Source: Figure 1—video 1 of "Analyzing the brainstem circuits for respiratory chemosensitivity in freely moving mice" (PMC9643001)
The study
The authors image brainstem neurons in awake, freely moving adult mice through an implanted GRIN lens and a head-mounted mini-microscope, while breathing is recorded by whole-body plethysmography and inspired CO2 is raised (hypercapnia). Most recordings use the calcium indicator GCaMP6.

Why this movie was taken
It is a control. Neurons of the retrotrapezoid nucleus (RTN) express GFP under the synapsin promoter; GFP does not report calcium and no GCaMP is present. It is a screen recording of the analysis software. Top right: greyscale, single-wavelength fluorescence (labelled TIFF_MC; field 596 x 531 µm), with six regions of interest outlined in red. Top left: fluorescence traces of these regions (red, C00 to C07, not all numbers used). Bottom left: CO2 (%), stepping from 0 to about 6 and back, and the breathing trace (white). Bottom right: video of the plethysmography chamber. Time axes are in seconds; the recording lasts 599.7 s, about 10 frames/s. The full traces are displayed from the start.

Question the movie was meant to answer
What fluorescence changes, if any, are recorded from a calcium-insensitive label while the mouse moves, breathes and is exposed to raised CO2?

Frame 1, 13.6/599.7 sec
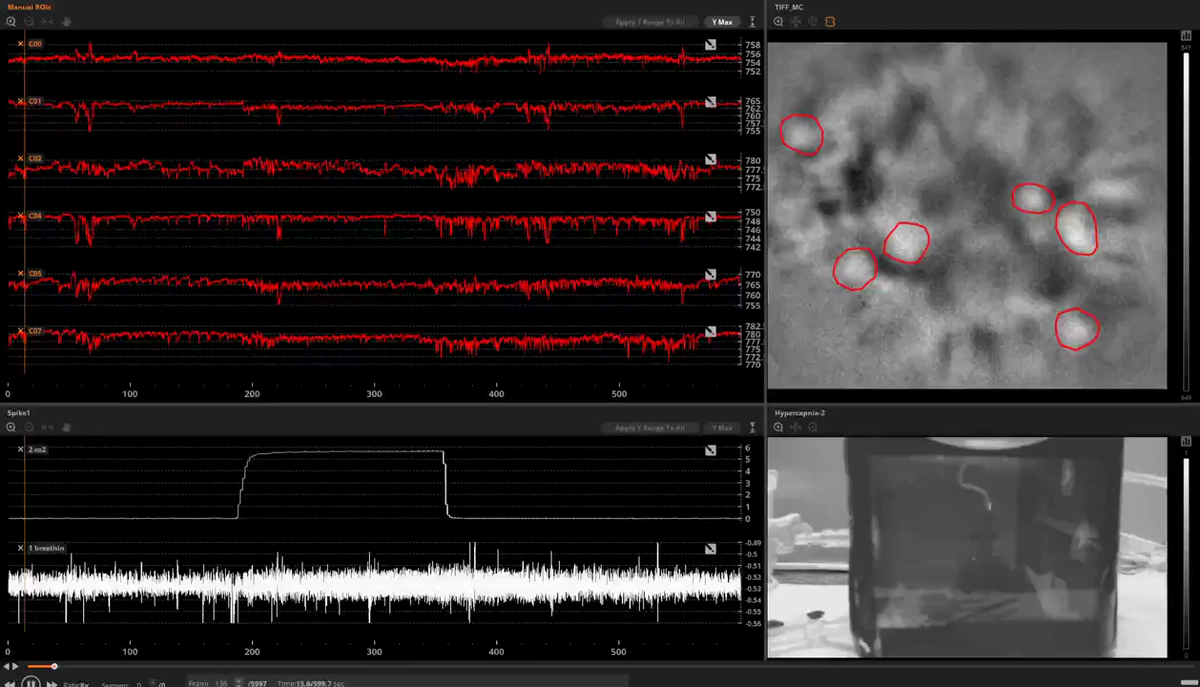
The mouse is breathing CO2-free gas, before any chemical challenge, and the GFP-labelled cells of its retrotrapezoid nucleus (RTN) give a nearly steady signal. The RTN lies near the ventral surface of the medulla. From other work, many of its neurons sense the rise in CO2/H+ directly (PMC11376338) and also receive input from other chemoreceptors, then excite the breathing rhythm and motor networks, so that ventilation rises and CO2 is cleared.

Here the synapsin promoter drives GFP in neurons generally, so the six outlined bright profiles are probably cell bodies, but not necessarily chemosensitive ones. Dark patches between them may be vessels or unlabelled tissue. GFP brightness does not follow calcium, so these cells could fire without any sign of it in the traces. What can change the signal is brain movement, focus, blood absorption or, perhaps slightly, pH. The field's average brightness is held constant, so only changes relative to the surroundings show.

At 13.6 s the CO2 trace is at 0% and the breathing trace is in its baseline band, but C04 and C07 already make small, brief dips around the cursor. The test is whether raised CO2, the stronger breathing it should evoke, or movement alters a label that cannot report neuronal activity.

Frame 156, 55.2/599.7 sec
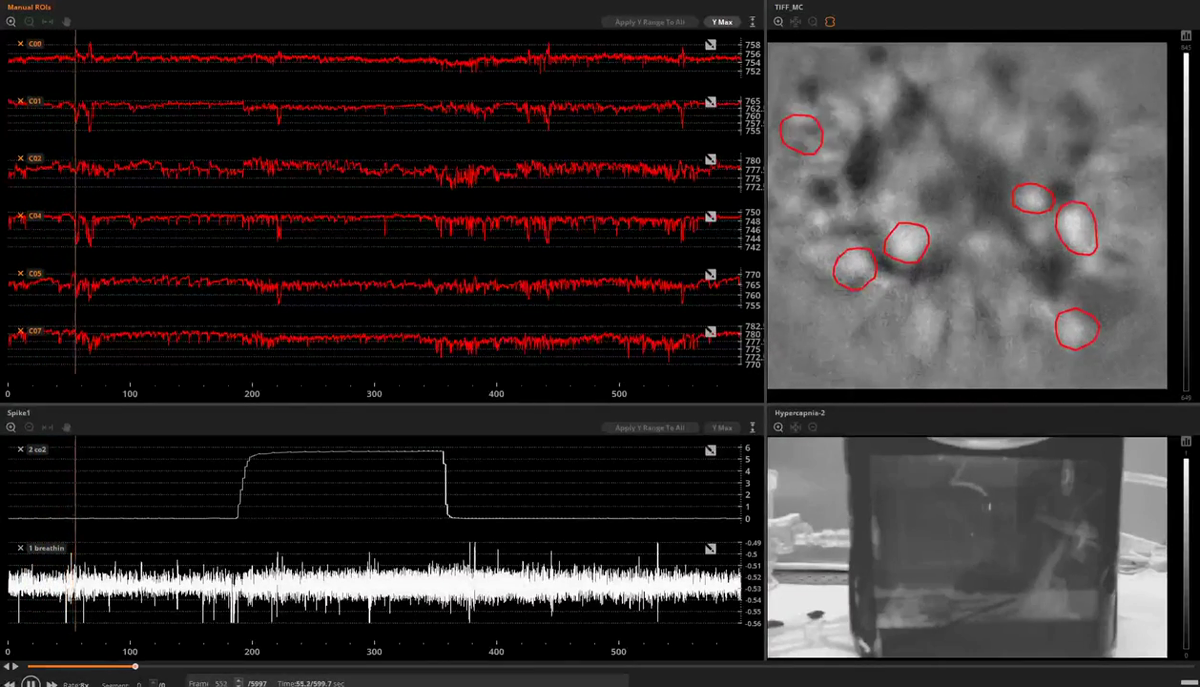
The brainstem tissue has shifted under the lens, and the GFP signal changes with it while inspired CO2 is still 0%. The labelled cells held their places and brightness for most of this interval. By 55.2 s, those on one side have slipped against their outlines, one outline now holds darker tissue, and the dark patches at the field's lower edge have faded. Cells on the opposite side stay nearly in register, so the tissue probably tilted or deformed and changed depth, which motion correction cannot fully undo.

Around the cursor, C01 and C04 dip while C00 rises slightly. Such opposite signs fit cells moving into or out of their outlines or focus better than a shared pH or blood change. The head cable has also changed position and the breathing trace has large brief deflections nearby, so head or body movement is the likely cause. In a GCaMP recording, C00's rise could pass for activation and the dips for inhibition.

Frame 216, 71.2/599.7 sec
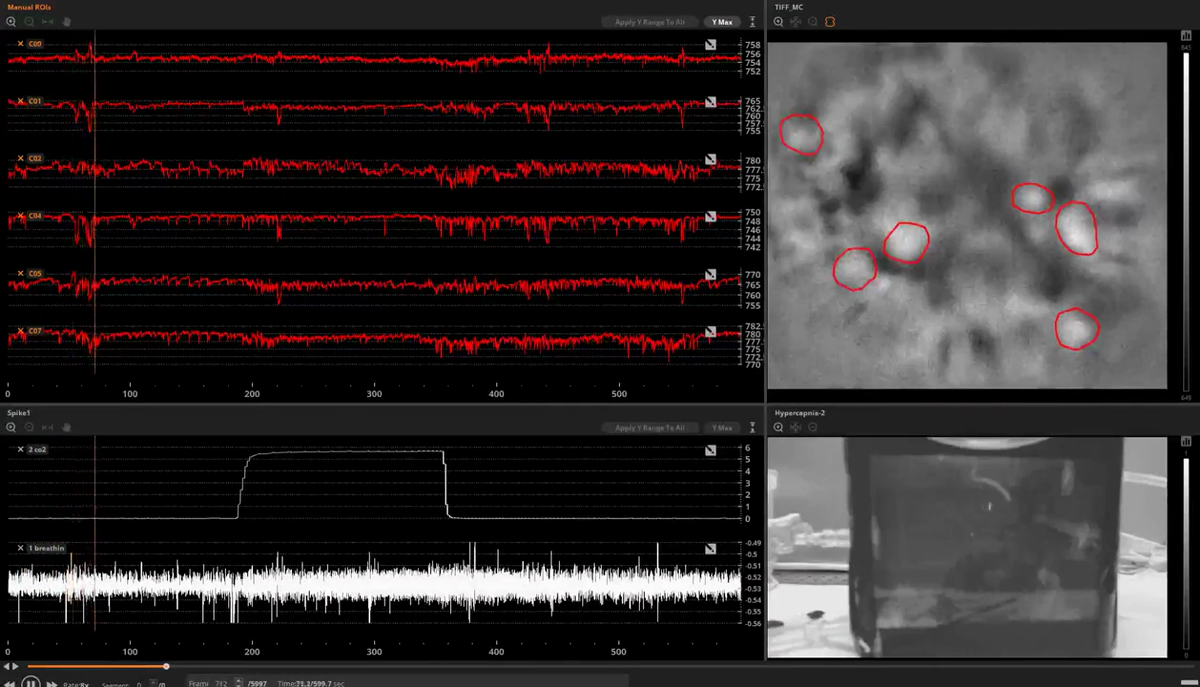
The brainstem tissue springs back under the lens, slips a second time as the mouse stands up, and returns again, all before any CO2 is given. By about 58 s the labelled cells are back in register. At about 64-68 s the earlier displacement reappears: darker tissue enters the outermost outline and the patches at the field's edge fade. By 71.2 s the cells fill their outlines again and the patches are back.

C01 and C04 make a second, deeper dip of roughly 1% near 67 s, C05 and C07 dip too, C00 peaks as they fall, and all are back near baseline at the cursor. That 1% is measured on a large background: C01 loses about a third of its contrast above the field while staying within its outline, so defocus is likely there.

The mouse's dark body rises from the floor as the slip peaks and drops as the tissue returns, so rearing, with its change of head posture, is the likely trigger. Reversal within seconds to the same arrangement suggests elastic movement of soft medulla against the rigid lens, rather than bleaching, cell damage or a lasting focus drift. Repeated, opposite-signed transients like these could mimic reproducible neuronal responses in GCaMP data.

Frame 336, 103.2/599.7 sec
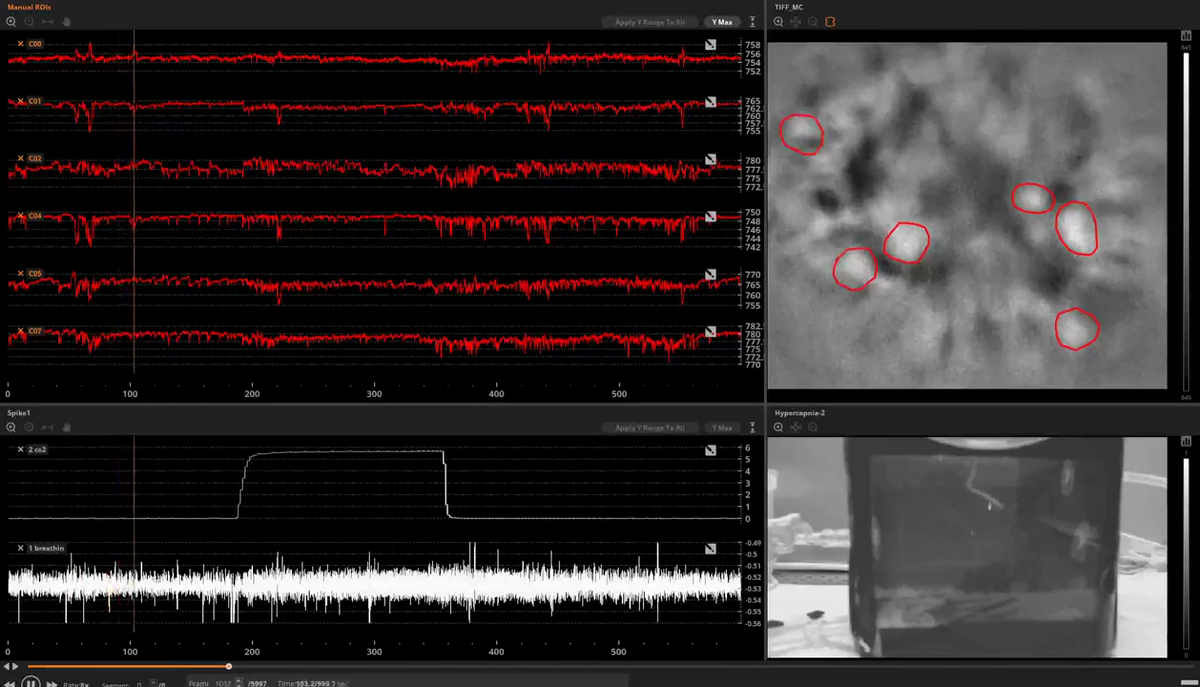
The brainstem tissue rests quietly against the lens until about 100 s, then shifts into a second, milder position, still with inspired CO2 at 0%. From 71 s to roughly 100 s the labelled cells stay in register and C00, C01 and C04 run nearly flat. At about 100 s the cells on one side of the field are displaced again: dark tissue enters the lower edge of the outermost outline, a dark band appears beside a neighbouring cell, and the patches at the field's lower edge fade somewhat. Cells on the opposite side barely move.

This resembles a weaker form of the two earlier slips, so the medulla probably deforms in a preferred direction. C02 has risen by about 2 units, C00 makes a small, brief rise, and C01 and C04 dip slightly, so the milder position also changes cells with opposite signs.

The breathing trace stays within its baseline band, so a large change in ventilation is not needed. The mouse stays low on the chamber floor and its head cable hardly moves as the tissue shifts, so a slight head movement is possible but not shown. In GCaMP data, C02's rise could pass for sustained activation.

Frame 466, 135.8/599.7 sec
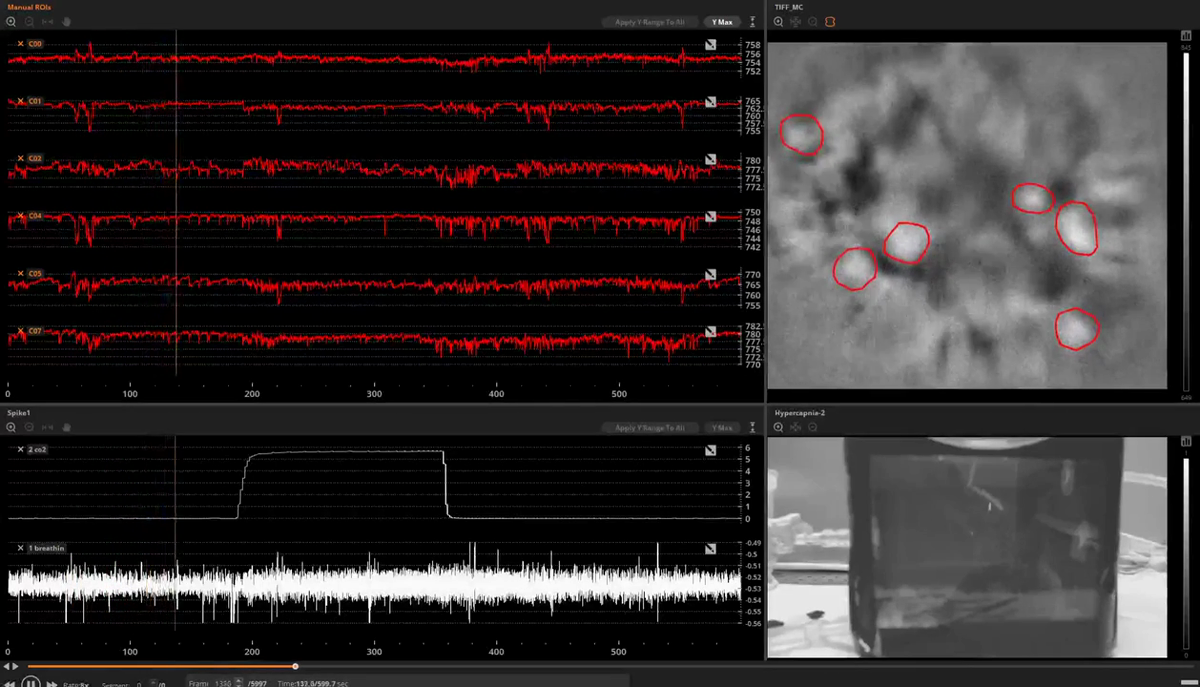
The brainstem tissue stays in its shifted position until about 126 s, then settles back, still at 0% CO2. The labelled cells remain within their outlines throughout, but until then the outermost outline keeps a dark lower rim. By 135.8 s that rim has gone, while the isolated dark patch on that side has broken up and blurred. The cells on the opposite side hardly change position.

C02 follows this sequence best: it stays raised by about 2 units while the tissue is shifted and falls back as it returns. C01 recovers from slightly below baseline, and C04 and C07 make only brief, narrow dips. The tissue can thus rest in either of two positions for tens of seconds, and each cell takes its own brightness from each position, probably through focus and nearby structure.

Breathing stays in its baseline band, the mouse stays low, and the cable shifts only slightly, so a small posture change is plausible. In GCaMP data, C02 could pass for a neuron active for 25 s and then silent, without any stimulus.

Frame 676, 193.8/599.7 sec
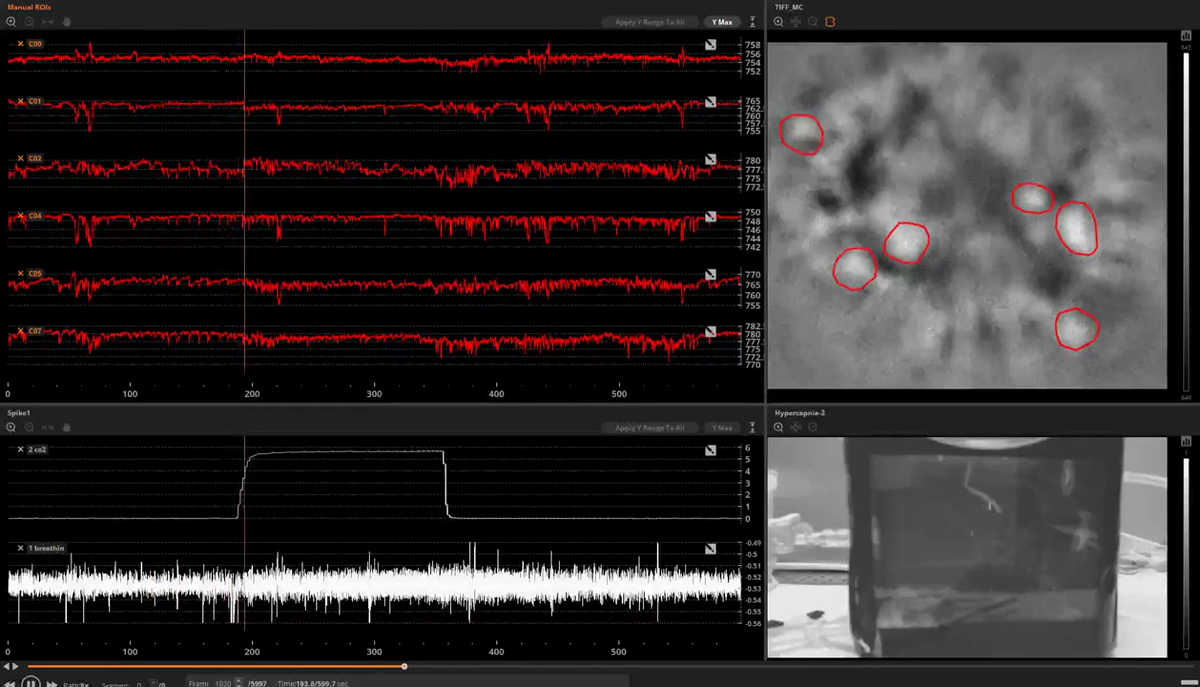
Raised CO2 has only just reached the mouse, and at almost the same moment the brainstem tissue flips into its second position under the lens. For most of the interval all six labelled cells fill their outlines and C00 and C01 run flat, with brief narrow dips in C04 and C07. The dark patch that broke up at 135.8 s soon re-forms, so that shift was small and reversible.

At 193.8 s chamber CO2 is climbing steeply through about 4%. Blood and brainstem CO2 should lag behind it, and the breathing band is not yet clearly wider. Large downward deflections in the breathing trace come just before the rise, so they probably reflect movement, sniffing or gas switching rather than a chemoreflex.

Within about a second, near 193 s, C02 steps up by roughly 2 units and C01 steps down by more than 1, as the outermost outline regains its dark lower edge. The same tissue position, with the same signs, was seen at about 100-125 s without CO2. A step this abrupt, while CO2 is still rising over many seconds, fits displacement and not pH. The mouse stays low and the cable hardly moves. In GCaMP data, C02's step could pass for a CO2 response because of its timing.

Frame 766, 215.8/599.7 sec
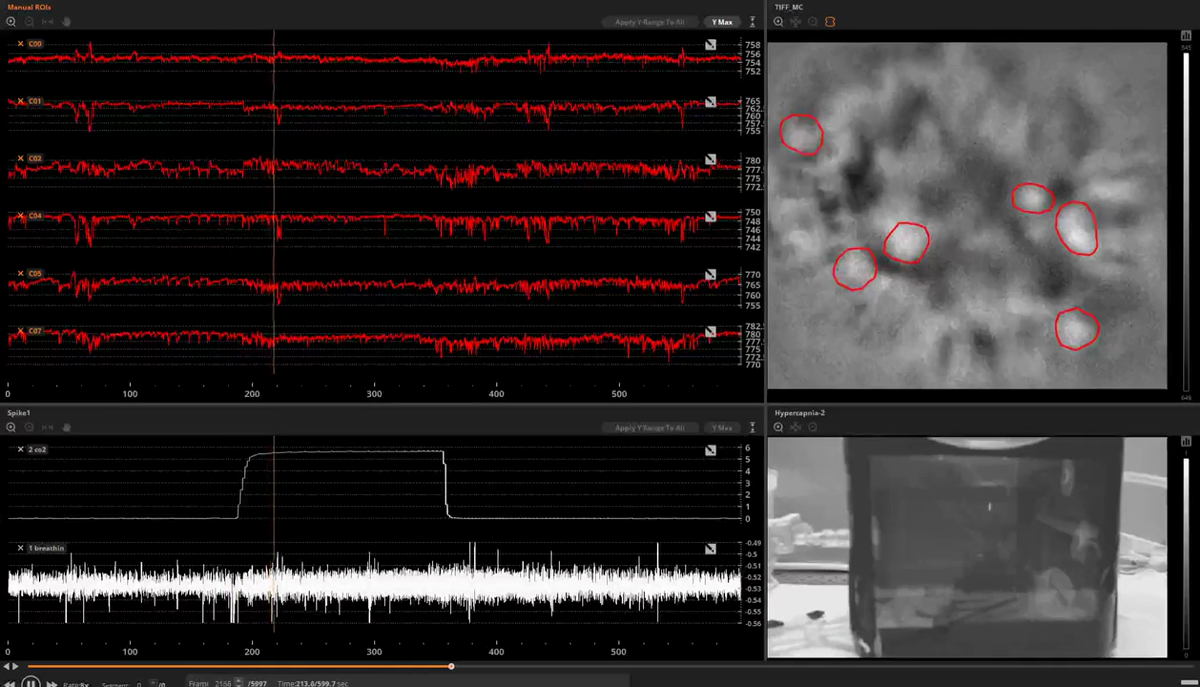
The mouse has now breathed more than 5% CO2 for about 15 s, and its ventilatory response is probably developing: the breathing band looks modestly wider than before the gas step, though movement may contribute. From other work, acidified blood and brainstem drive RTN neurons and other chemoreceptors to deepen and speed breathing on this time scale.

The brainstem tissue is less stable than before the step. It mostly keeps its second position but slips further for a second or so near 197 s, when darker tissue enters the outermost outline, the patches at the field's lower edge fade, and C01 and C04 dip briefly. By 215.8 s the dark patch on the side that slipped is fragmenting again.

The labelled cells show no common response. C00 stays near its earlier level and C04 only slightly below it, C02 stays raised, C01 stays at its lower step, and C05 and C07 sink slightly and look noisier. The raised C02 and lowered C01 match the tissue's position. The slight sinking of C05 and C07 could be defocus or a small pH or blood effect, which the movie does not separate. In GCaMP data, C02 could pass for sustained CO2 activation.

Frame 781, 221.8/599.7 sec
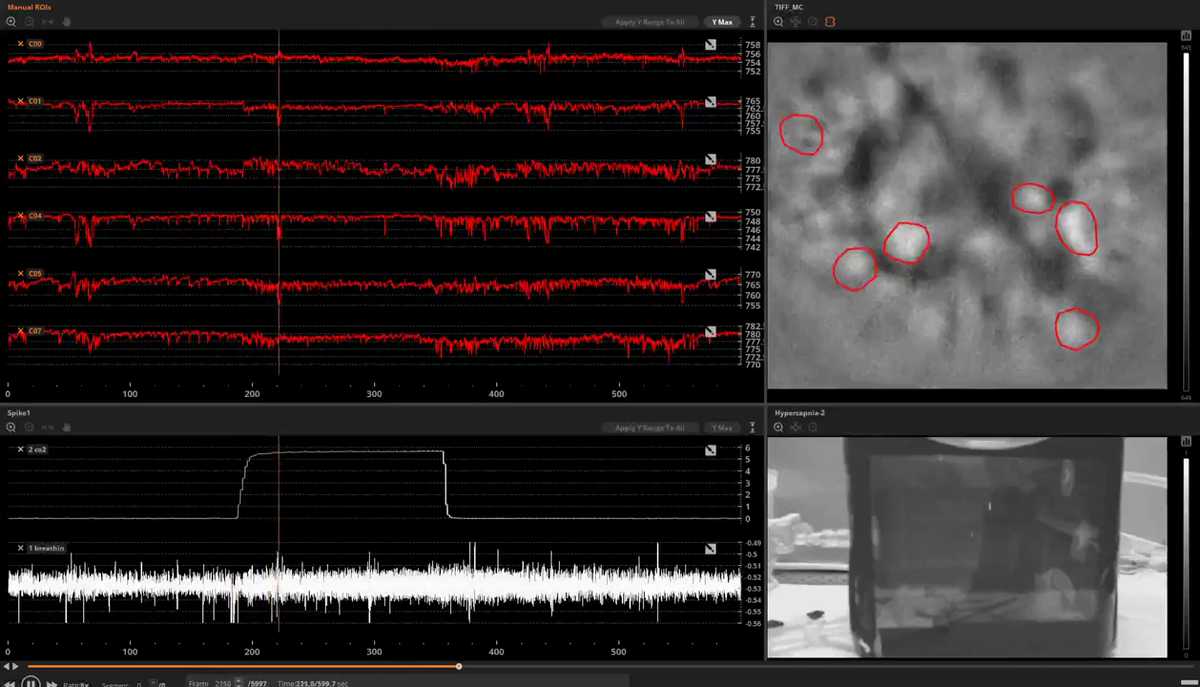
The brainstem tissue slips strongly under the lens as the mouse rears, now during steady CO2 near 5.5%, and several GFP-labelled cells lose signal together. The cells hold their places for the first few seconds. Then, within about 2 s, dark tissue enters the outermost outline and replaces most of its bright profile, the dark patches at the field's lower edge fade, and the surrounding texture rearranges, while the cells on the opposite side stay nearly in register.

C01, C04 and C05 dip sharply around the cursor, C05 by roughly 1%, as C00 rises slightly. C04 is the outermost cell, which is displaced; C01 lies on the opposite side and dims in place, so it probably goes out of focus. This repeats the pattern seen at 55-67 s without added CO2, so CO2 is not required for it.

The mouse's dark body stands tall in the chamber as the slip peaks, as it did near 67 s, so rearing is the likely trigger; arousal by CO2 could have prompted it, but that is a guess. CO2 is flat here, arguing against sustained acidification of GFP. In GCaMP data, these dips could pass for CO2-inhibited neurons.

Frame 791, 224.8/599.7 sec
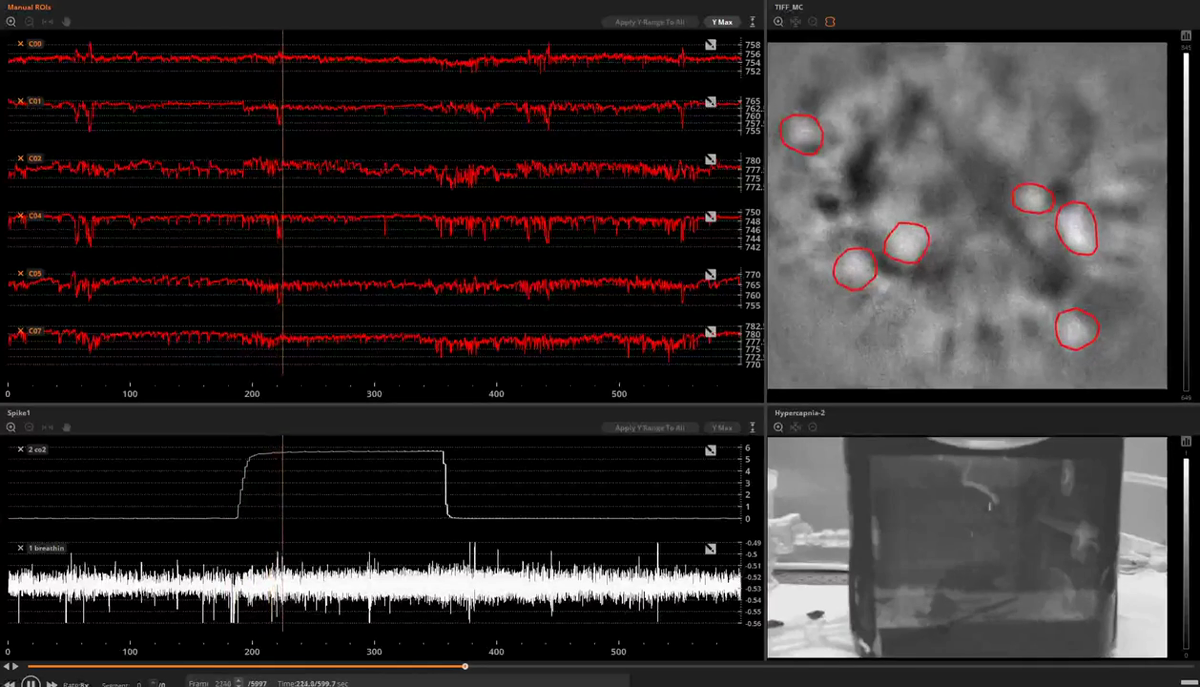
The brainstem tissue springs back under the lens within about 3 s as the mouse drops to all fours, while inspired CO2 stays near 5.5%. The slip persists briefly. Then, between closely spaced views, the labelled profile refills the outermost outline, the isolated dark patch on that side re-forms, and the patches at the field's lower edge sharpen. The cells on the opposite side stay in register, and the restored arrangement then holds.

C01, C04 and C05 have climbed back close to their pre-dip levels at the cursor, and C00's small rise has subsided. GFP was therefore probably neither bleached nor lost from these cells; it had moved out of focus or out of the outlines. Sustained CO2 predicts neither this recovery nor its speed, whereas elastic return of soft medulla does, as at 58 and 71 s.

The mouse's body sinks toward the floor and the head cable swings back into view as the tissue returns, so ending the rear probably released the strain. In GCaMP data, this rebound could pass for neurons recovering from brief inhibition.

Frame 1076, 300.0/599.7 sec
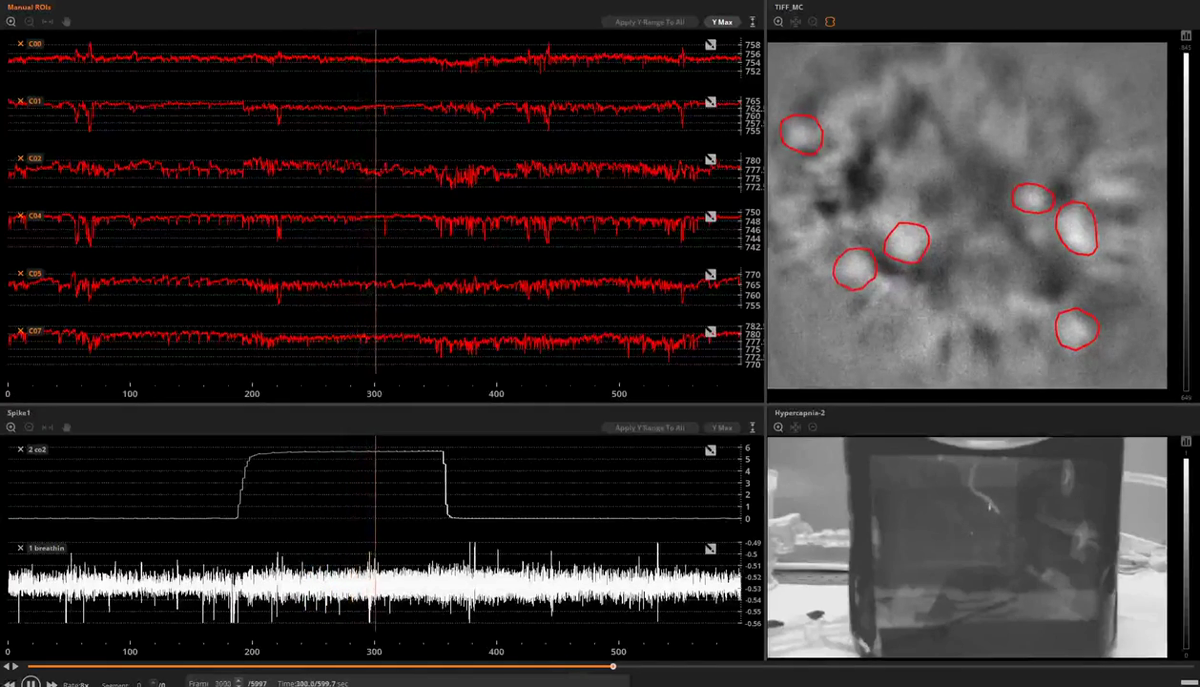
The mouse keeps its brainstem under a sustained CO2 load, and the GFP-labelled cells make no large excursion through this 75 s at about 5.6%. The tissue stays mostly in the position it took at CO2 onset, with small local shifts, and then returns toward its earlier position at about 290 s. The breathing band stays wider than before the gas step, consistent with a maintained ventilatory response.

C02 stays raised until about 290 s and falls as the tissue returns; C01 stays flat at its lowered step and then starts to recover. CO2 does not change at that moment, so these two signals follow the tissue's position and not the gas.

By now CO2 should have equilibrated well into blood and medulla, so a pH or blood-flow effect should appear as a lasting offset while CO2 is high. C00 and C04 stay near their earlier levels, but C05 and C07 sit about 0.1-0.2% lower than before the step, so a small effect is not excluded. Stronger breathing alone does not cause large dips. The cable also moves repeatedly without a large slip, so probably only certain postures or forces strain the tissue enough. The cells keep their contrast, arguing against appreciable bleaching.

